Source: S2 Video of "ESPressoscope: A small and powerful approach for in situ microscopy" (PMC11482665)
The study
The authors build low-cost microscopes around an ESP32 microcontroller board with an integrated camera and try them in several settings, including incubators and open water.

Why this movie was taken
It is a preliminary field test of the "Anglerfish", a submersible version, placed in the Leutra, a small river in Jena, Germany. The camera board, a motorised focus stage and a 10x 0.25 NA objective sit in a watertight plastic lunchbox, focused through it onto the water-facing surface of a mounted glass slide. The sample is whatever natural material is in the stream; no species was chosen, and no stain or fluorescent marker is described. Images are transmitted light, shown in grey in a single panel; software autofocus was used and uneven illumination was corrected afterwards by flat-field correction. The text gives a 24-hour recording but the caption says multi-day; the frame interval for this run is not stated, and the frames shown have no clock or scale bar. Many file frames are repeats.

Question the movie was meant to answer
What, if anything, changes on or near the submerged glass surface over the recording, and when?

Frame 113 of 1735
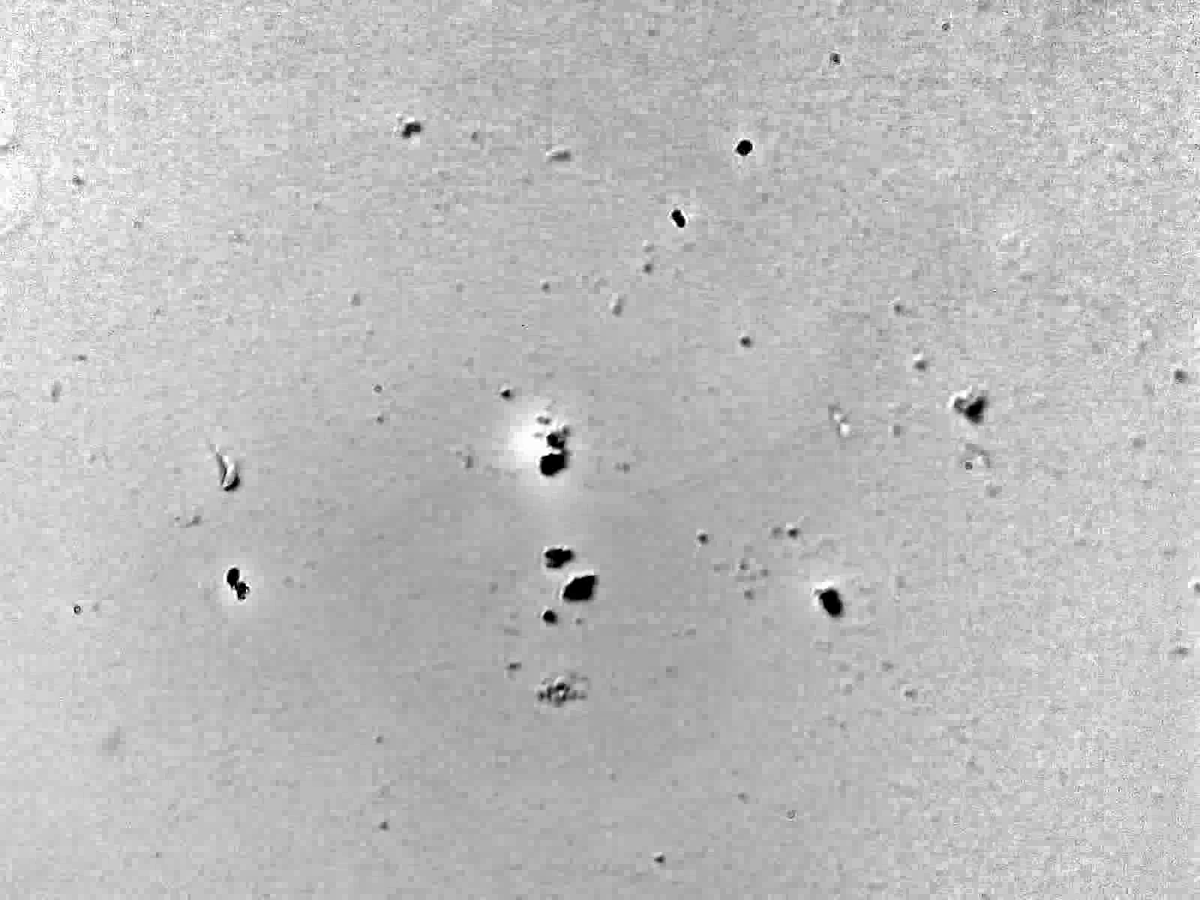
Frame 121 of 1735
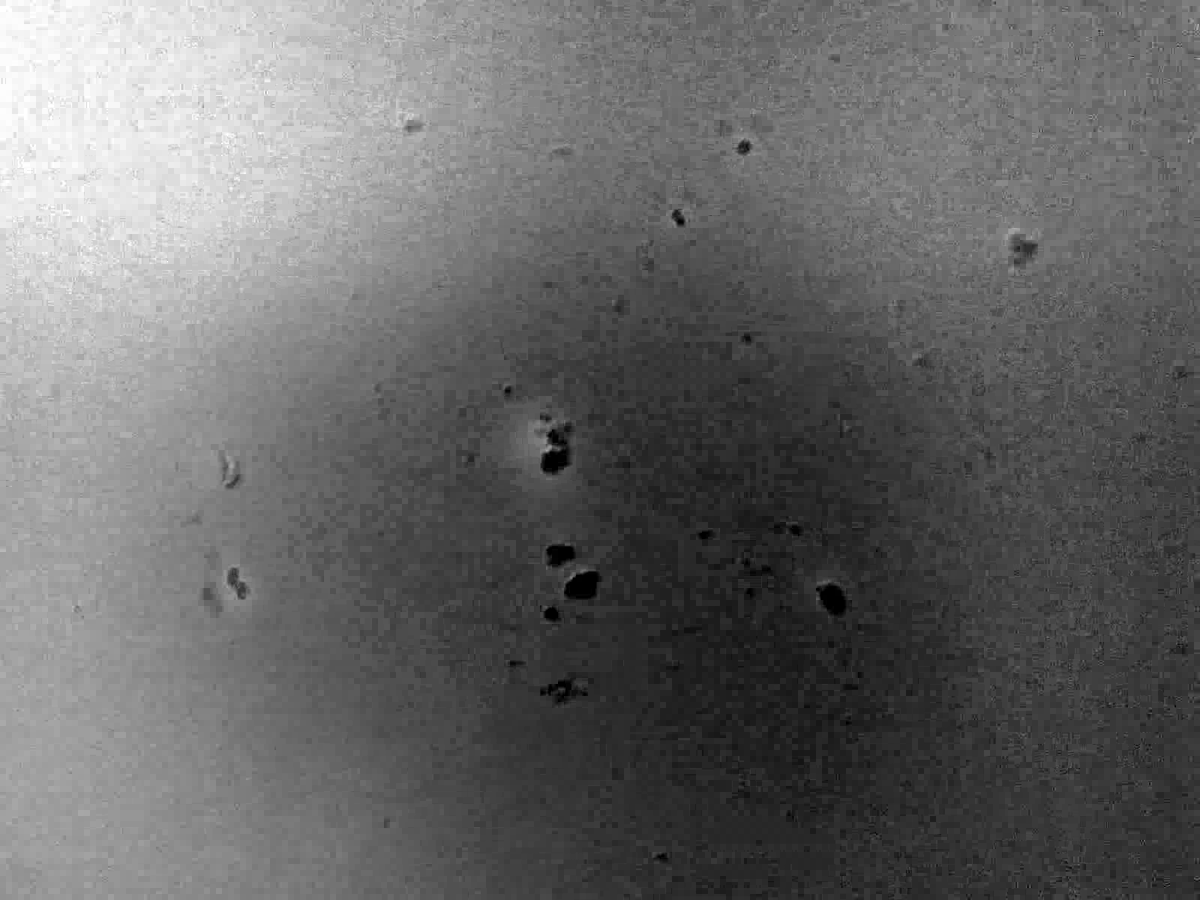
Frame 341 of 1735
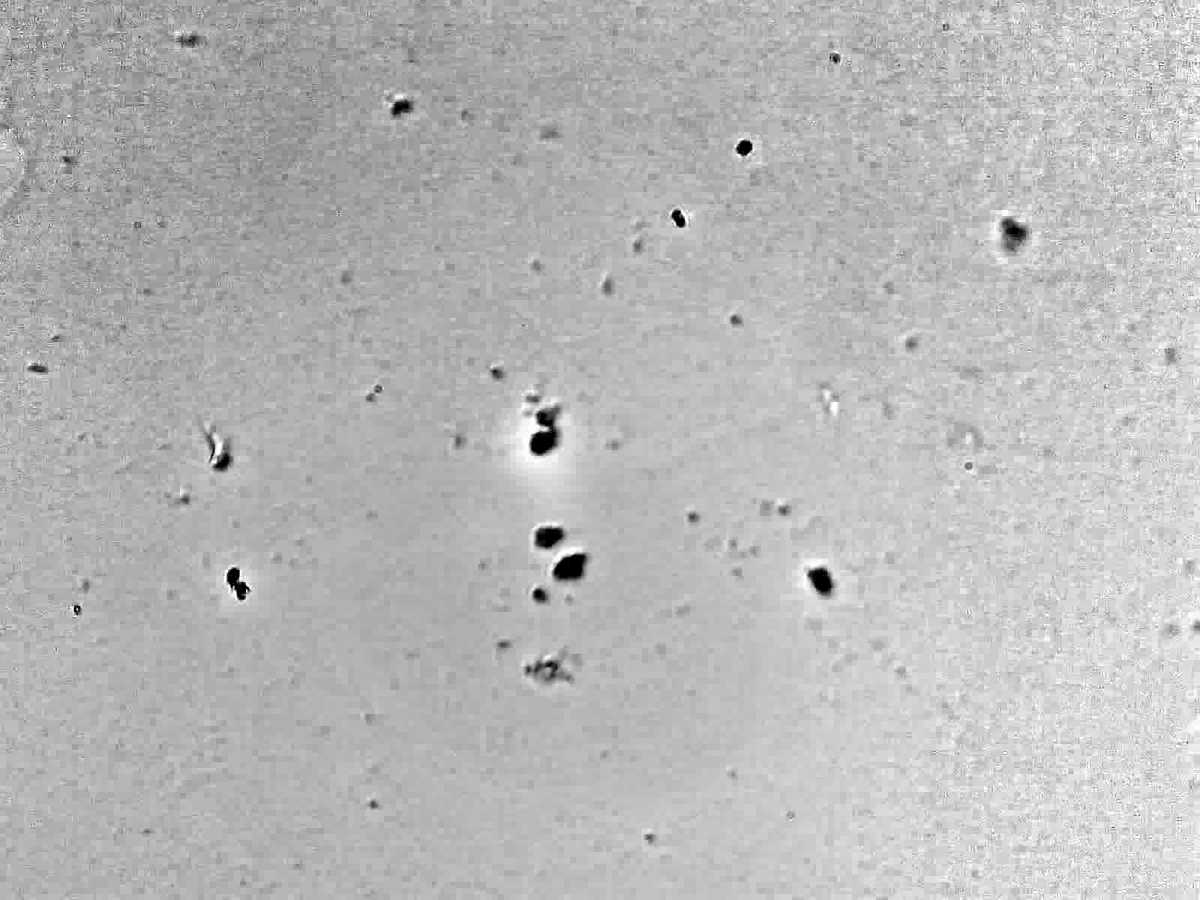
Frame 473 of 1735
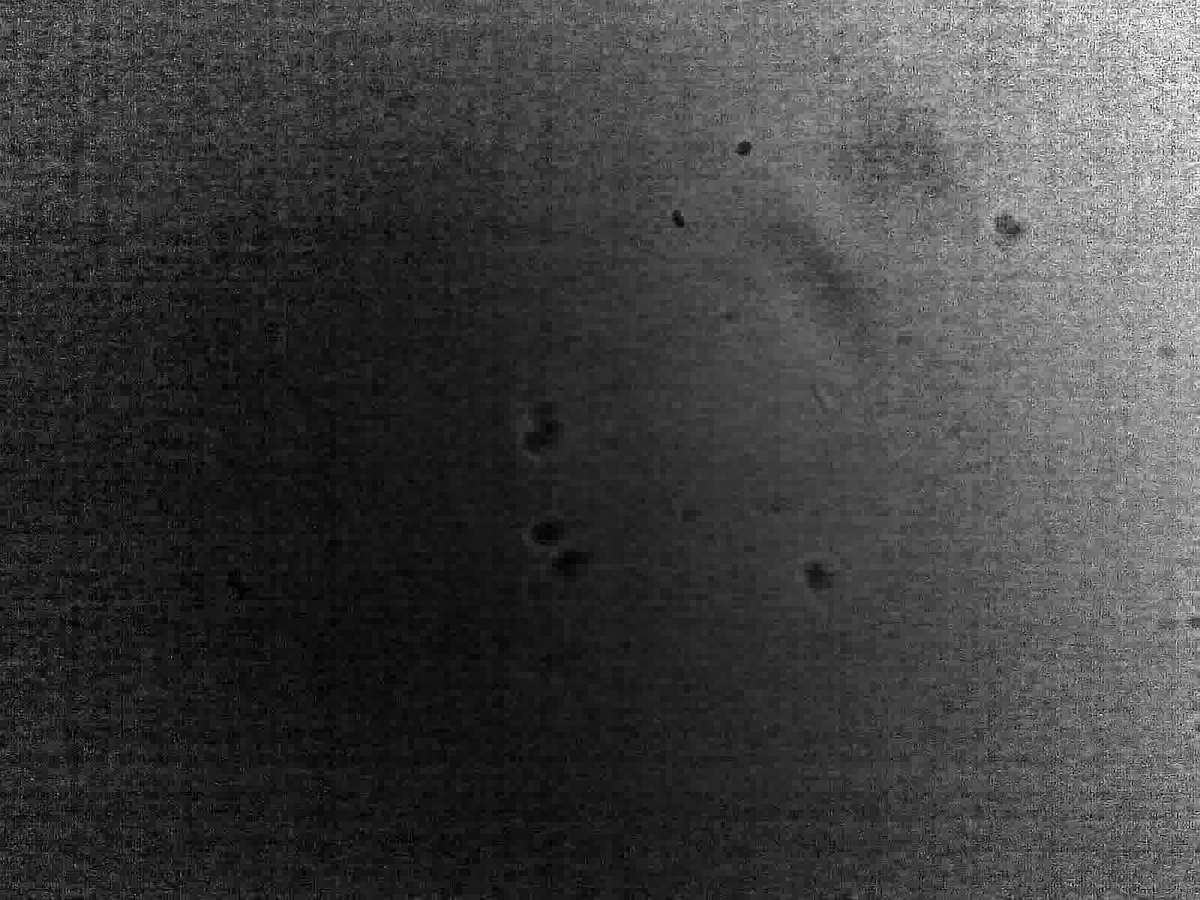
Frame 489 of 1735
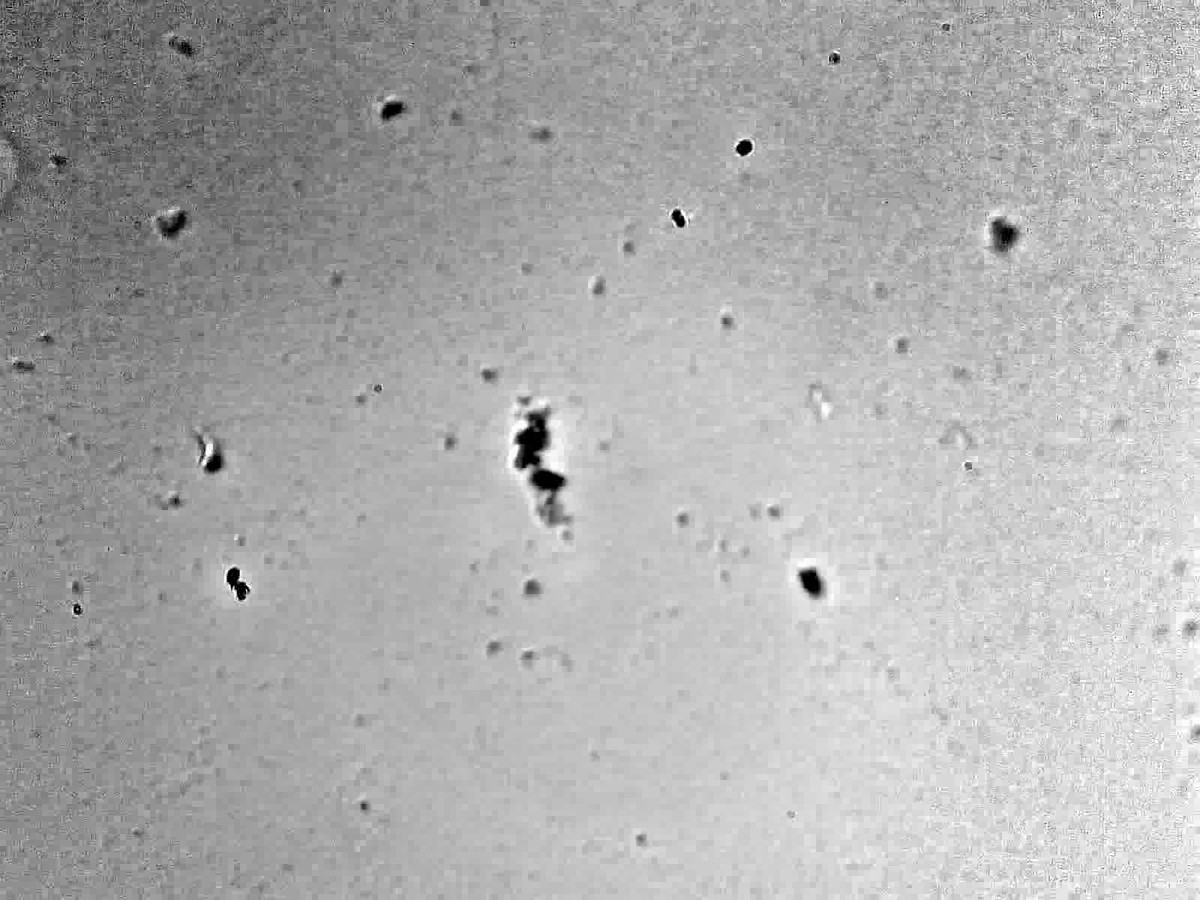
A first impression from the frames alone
The rod creeps by about one body length, mostly along its own axis, after turning level. Seen in frames: by eye on the close-ups, the rod-to-flake distance widens slowly and almost steadily from about frame 99 to 792, then levels off. From about frame 248 the neighbouring speck keeps nearly the same distance from the flake. The rod goes from steeply oblique to roughly level by 341, tips back at 396 to 446, and is level again from 489. Much of the later displacement is therefore leftward along its long axis. This qualifies my note that its centre barely moved. Established knowledge: raphid diatoms glide along their long axis, though usually far faster than this would be if the recording lasts a day or more. Inference: a very slow or intermittent glider, a filament elongating from one end, or a tethered particle slowly dragged by flow. It is the best hidden slow mover because its neighbour serves as a local drift control.

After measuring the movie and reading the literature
River rod swings, then hops, not creeps
One tiny unidentified rod on glass in a stream ended up about one body length to the left, but it got there by swinging about one end and then making three sudden, partly sideways hops, not by creeping steadily along its own length; what moved it is not known.

What moved this rod is untested: flow was not recorded, the rod was not identified, and my automatic search for other objects changing at the same moments was swamped by compression noise. What follows concerns one rod in one movie.

The rod near the left edge does finish about one body length left of where it started. I registered usable frames to five stuck landmarks and checked against a nearby flake. The rod moved about 18 px while the flake, and after frame 256 the neighbouring speck, stayed within about 3 px. The displacement is real and not stage drift.

The way it moved is not as first described. Up to frame 484 the rod mostly swings: from about 66 degrees through level to -9, back to 41, then about 29. Its right-hand end stays closer to one place than its left-hand end. The early displacement is therefore largely rotation, though not about a perfectly fixed point. The neighbour is a poor control early, since it jumps about 15 px near frame 240.

After 484 both ends move, in three steps of a few file frames each: 484-490, 598-604 and 727-730. Long plateaus between them drift by about 1 px per 100 frames or less in x. In two of the three steps the sideways part exceeds the part along the rod; opposite vertical hops partly cancel, which made the net path look lengthwise. Rod length stays at 16-19 px, so it did not evidently grow.

My best guess, about 60%, is water movement acting on a loosely held object. The evidence is mixed. One of three steps falls in the same interval as a collapse of the central debris clump and arrival of a new particle. The second ends a slide of the whole image, and the third comes with a brightness change; both are only suggestive. The rod is gone after the disturbance at 1120. Against this, none of eight strong dimming events brackets a step, another image slide at 1018-1036 gave none, and a large ciliate passing nearby did not shift it. A motile cell making brief glides therefore remains possible, about 25%; pivoting on one contact is documented in a gliding diatom. Steady axial gliding and elongation are disfavoured by the traces.

The passages of the source paper that I read do not mention the rod. Fig 3d matches frame 661 and probably shows it unmarked; Fig 3e marks other organisms. The other two movies show different experiments, so repetition cannot be tested. This is one unidentified object, of low interest.

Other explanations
1) Intermittently motile cell, for example a raphid diatom pivoting on one contact with brief glides: about 25%. For: such pivoting is known; 2 of 3 steps lack a visible collapse; step duration gives only a lower bound on speed. Against: cross-axis shifts in 2 of 3 steps, long rests, first step shared with a debris collapse. No chlorophyll or identity test exists for this movie.
2) Slow continuous axial glide as proposed: under 3%; plateaus and cross-axis steps oppose it.
3) Elongating filament: under 3%; length stays 16-19 px and both ends translate in steps 2 and 3.
4) Pure pivot on one fixed end throughout: wrong after 484. Before that it is only approximate: the best fixed point over 256-484 still has sd 1.0/0.7 px, and lies about 5 px from the centre, not at the tip. The 0.2 px fit at 310-375 spans only 13 deg.
5) Drift, focus, magnification or edge artefact: under 5%; landmarks and flake hold to about 3 px, and the rod meets the image edge only from about frame 830, after all steps. Blur and compression limit end positions.

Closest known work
Nearest opened: PMC13056149 (passages): gliding diatom Craspedostauros australis pivots around a short raphe contact and glides at up to about 8 um/s. Same: a rod turning around a local contact. Differs: identified, active, continuously tracked cells; here one unidentified rod that mostly rests.
PMC5491521 (opened at passages): bacteria on glass detach and re-attach individual tethers, with nanoscopic displacements. Same: partial release and re-sticking. Differs: sub-micrometre scale, flow arrested, no body-length hops.
Not opened (abstracts only): PMC11616601 SuMOS and PMC4945872 (underwater substrate microscopes); PMC4380156 Achnanthidium stalks.
What is left as new: only one example, in a stream, of a swing followed by hops; no new mechanism.

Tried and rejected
Black spots as sample markers: the two tested do not move and are sensor-side dust. Translation-only registration: replaced by a similarity fit as scale drifts up to about 0.5%. Automatic count of other objects changing at each step: dominated by compression noise (median 52 spots per boundary, most in noisy late frames), so inconclusive. Strong dimming as the trigger: none of eight dimming events is bracketed by a step. Nearby swimmer as the trigger: ciliate at 661-664 gave no step. Physical size: no scale bar, so distances stay in pixels. Loading attempts that failed: checks (partial).

